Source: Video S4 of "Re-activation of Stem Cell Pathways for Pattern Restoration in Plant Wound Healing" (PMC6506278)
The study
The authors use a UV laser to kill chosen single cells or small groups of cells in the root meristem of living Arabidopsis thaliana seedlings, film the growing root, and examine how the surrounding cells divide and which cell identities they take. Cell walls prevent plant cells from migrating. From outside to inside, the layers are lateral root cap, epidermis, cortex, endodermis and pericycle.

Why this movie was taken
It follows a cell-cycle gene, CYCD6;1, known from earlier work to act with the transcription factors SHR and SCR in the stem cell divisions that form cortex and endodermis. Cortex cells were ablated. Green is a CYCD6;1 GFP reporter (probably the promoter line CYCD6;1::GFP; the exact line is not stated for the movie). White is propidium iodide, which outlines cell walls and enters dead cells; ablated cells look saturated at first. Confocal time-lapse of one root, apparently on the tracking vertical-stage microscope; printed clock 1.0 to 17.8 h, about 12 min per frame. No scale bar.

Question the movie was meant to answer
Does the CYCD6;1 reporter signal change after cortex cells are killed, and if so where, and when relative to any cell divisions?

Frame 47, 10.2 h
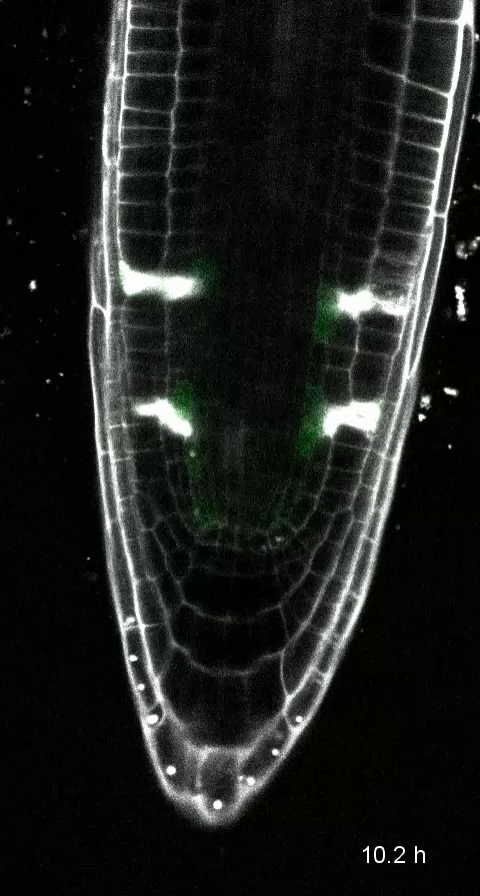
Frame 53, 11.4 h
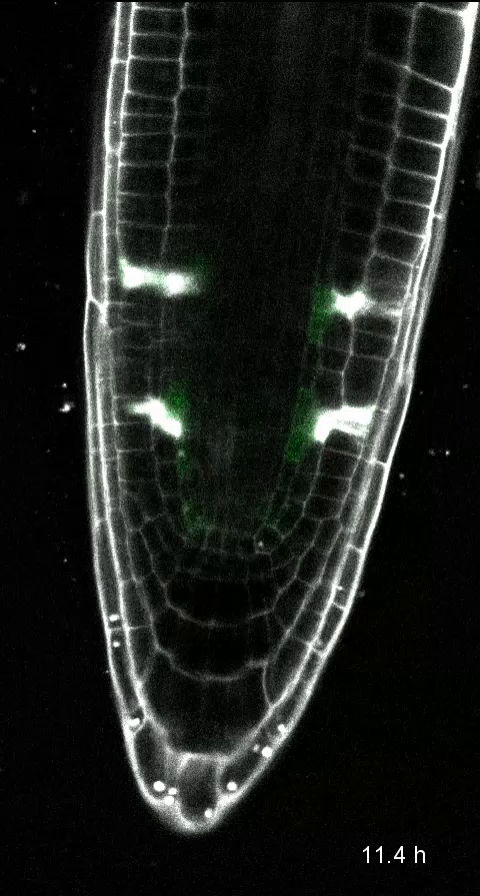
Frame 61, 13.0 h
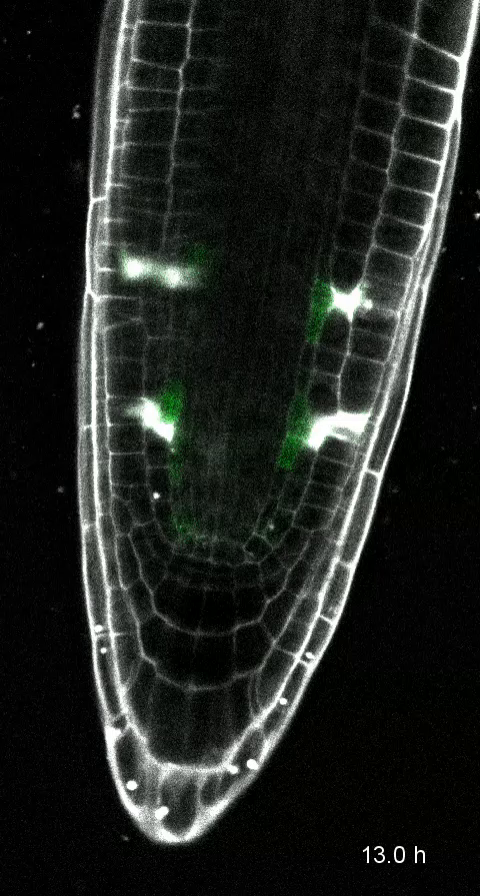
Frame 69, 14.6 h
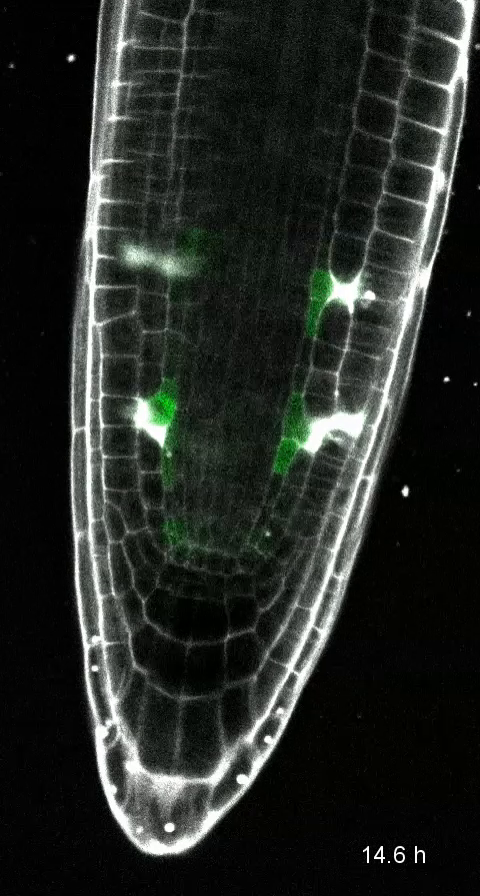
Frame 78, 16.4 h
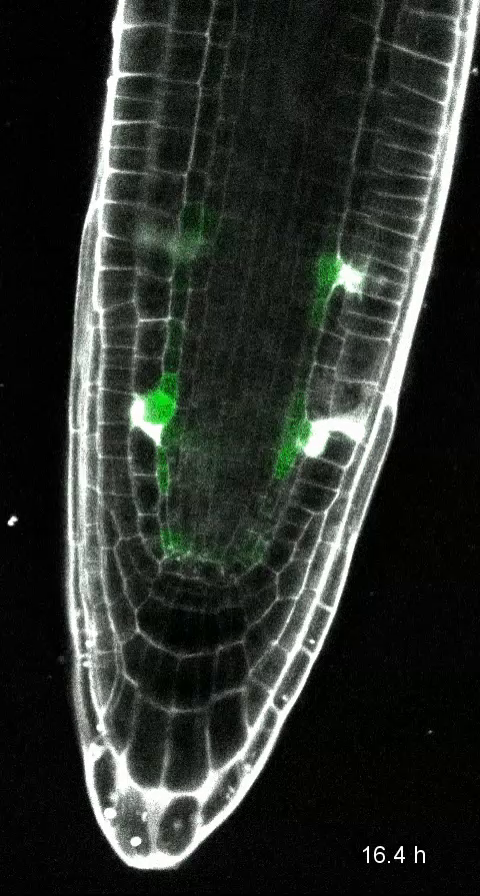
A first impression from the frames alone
A rounded CYCD6;1-positive cell grows into the dead cell's space and may be the product of an early, unseen division. Frames show a patch above the corpse's inner end at 10.2 h, a rounded outline by 11.4 h, and then the brightest cell in the root, sitting largely in the cortical position and indenting the corpse. A smaller reporter-positive wedge lies above and inside it by about 15.4 h. Inference: it may already be an outer daughter by 11.4 h, which would shorten the apparent lag of about 12 h between reporter and division. Otherwise an undivided endodermal cell is swelling into the lost space. Its continued brightening in a cortical position also raises the question of when the promoter switches off.

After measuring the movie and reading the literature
A wound-edge root cell bulges into dead space
Beside one killed cortex cell in one root, a cell carrying the CYCD6;1 reporter widens into the shrinking corpse, but the movie cannot show whether a division made it, and the paper's own Figure 5D already shows a similar glowing, bulging cell that has divided.

When a cortex cell is killed, the endodermal cell inside it normally switches on CYCD6;1 and later divides, and an outer daughter fills the gap. The first reader saw a green, rounded cell in the cup of the corpse at the lower left wound and suspected that it was already the product of an unseen division.

What could not be tested comes first. The movie is one optical plane of one root, the site is hidden by the corpse's glare before about 8.5 h, and no identity or nuclear marker is present. Everything below concerns one cell at one of four wounds.

The cell is real. It becomes rounder and is the brightest of five measured sites. From 13.2 to 17.6 h it widens from 24 to 32 pixels almost wholly on its outer side, while the wedge-shaped cell above keeps its width; about half of it comes to lie outside the cortex/endodermis wall line. So late growth into the cortical space is not just glare. Earlier growth partly is: the saturated corpse shrinks from 1,476 to about 600 pixels by 12 h, and the paper warns of this overlap. The brightening is also partly general, because the niche and the other wounds brighten too.

Was it born of a division? An oblique wall separates it from the wedge, readable from 13-14 h. The round cell is 2.5-3.1 times brighter than the wedge in all 16 frames sampled from 8.8 h. Fresh sisters should share free GFP equally, and the one pair in Figure 5D looks equal by eye. The wedge is therefore more likely a neighbour (inference). Against this, the ratio is only 1.6-1.8 at 8.0-8.4 h; glare can explain it, but so could a division just before. A dim green strip inside lines up better with the pericycle, yet could be an inner sister. An early division would be ordinary: the paper gives a minimum of about 5 h, and Figure S5E shows about 40% of divisions by 8 h.

So the observation holds and the interpretation stays open. I put an undivided, expanding endodermal cell at about 0.5 and an early daughter at 0.35. Why it expands is untested. One of the three other wounds bulges weakly; none has an equally rounded cell.

The nearest known case is in the source paper: Figure 5D shows a rounded, reporter-positive outer daughter in the corpse at 16 h, before cortex identity is gained at about 16-24 h. What is left is the time course of one cell with no division resolved; a stack with a nuclear marker would settle it.

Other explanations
(a) Outer daughter of an early periclinal or oblique division before about 8.8 h, with the wedge or the dim strip as sister. For: oblique wall, partly cortical position, ratio of 1.6-1.8 at 8.0-8.4 h, the paper's minimum induction of about 5 h and about 40% of divisions by 8 h in untreated roots (read from Fig S5E); Fig 5D shows an outer daughter of this shape. Against: the wedge is already 2.5-3 times dimmer at 8.8 h; the strip is about 4-5 times dimmer and lines up with the pericycle file. About 0.35.
(b) Division between about 9 and 16 h that made wedge and round cell. For: the wall is first resolved at 13-14 h. Against: the brightness step predates it by at least 4 h at the same place. About 0.05.
(c) A cell from out of plane or another file. For: single plane, focus changes. Against: continuous track in the green endodermal file. About 0.1.
(d) Growth wholly an artefact of retreating glare. Explains much of the change before 12 h; against it afterwards, the outer edge moves 6 px outward in frames 62-76 while corpse area stays at about 600-630 px. Low for the late growth.

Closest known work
PMC6506278 (source; text passages and figures opened) is the nearest paper opened: same reporter, same wound, rounded reporter-positive outer daughter in the corpse (Fig 5D). Differs in being an endpoint with a clear periclinal wall. Left as new: only the time course of one such cell, with no division resolved. PMC7846283 and PMC12640907 (search abstracts only, not opened): CYCD6;1 and middle cortex without wounding. PMC12187931 (abstract only, not opened): calcium waves after root laser ablation. From memory, untested and not retrieved: later work of the same group on cell pressure or expansion guiding restorative division; it may already cover neighbour expansion.

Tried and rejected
Rounding by 11.4 h as proof of division: rejected, a retreating glare edge plus expansion gives the same outline, and eccentricity wavers (0.60 then 0.75). Absence of the oblique wall before 13 h as evidence of late division: rejected, other deep walls are unreadable then too. Late brightening as specific to this cell: rejected, niche and other wounds brighten together. Dim strip as certain inner sister: unproven, its top abuts the upper pericycle cell. Wall-line fractions of frames 82-84: discarded, wall detection jumped. mmc2-mmc4 as reporter controls: not possible. Searches in checks gave nothing closer than the source.

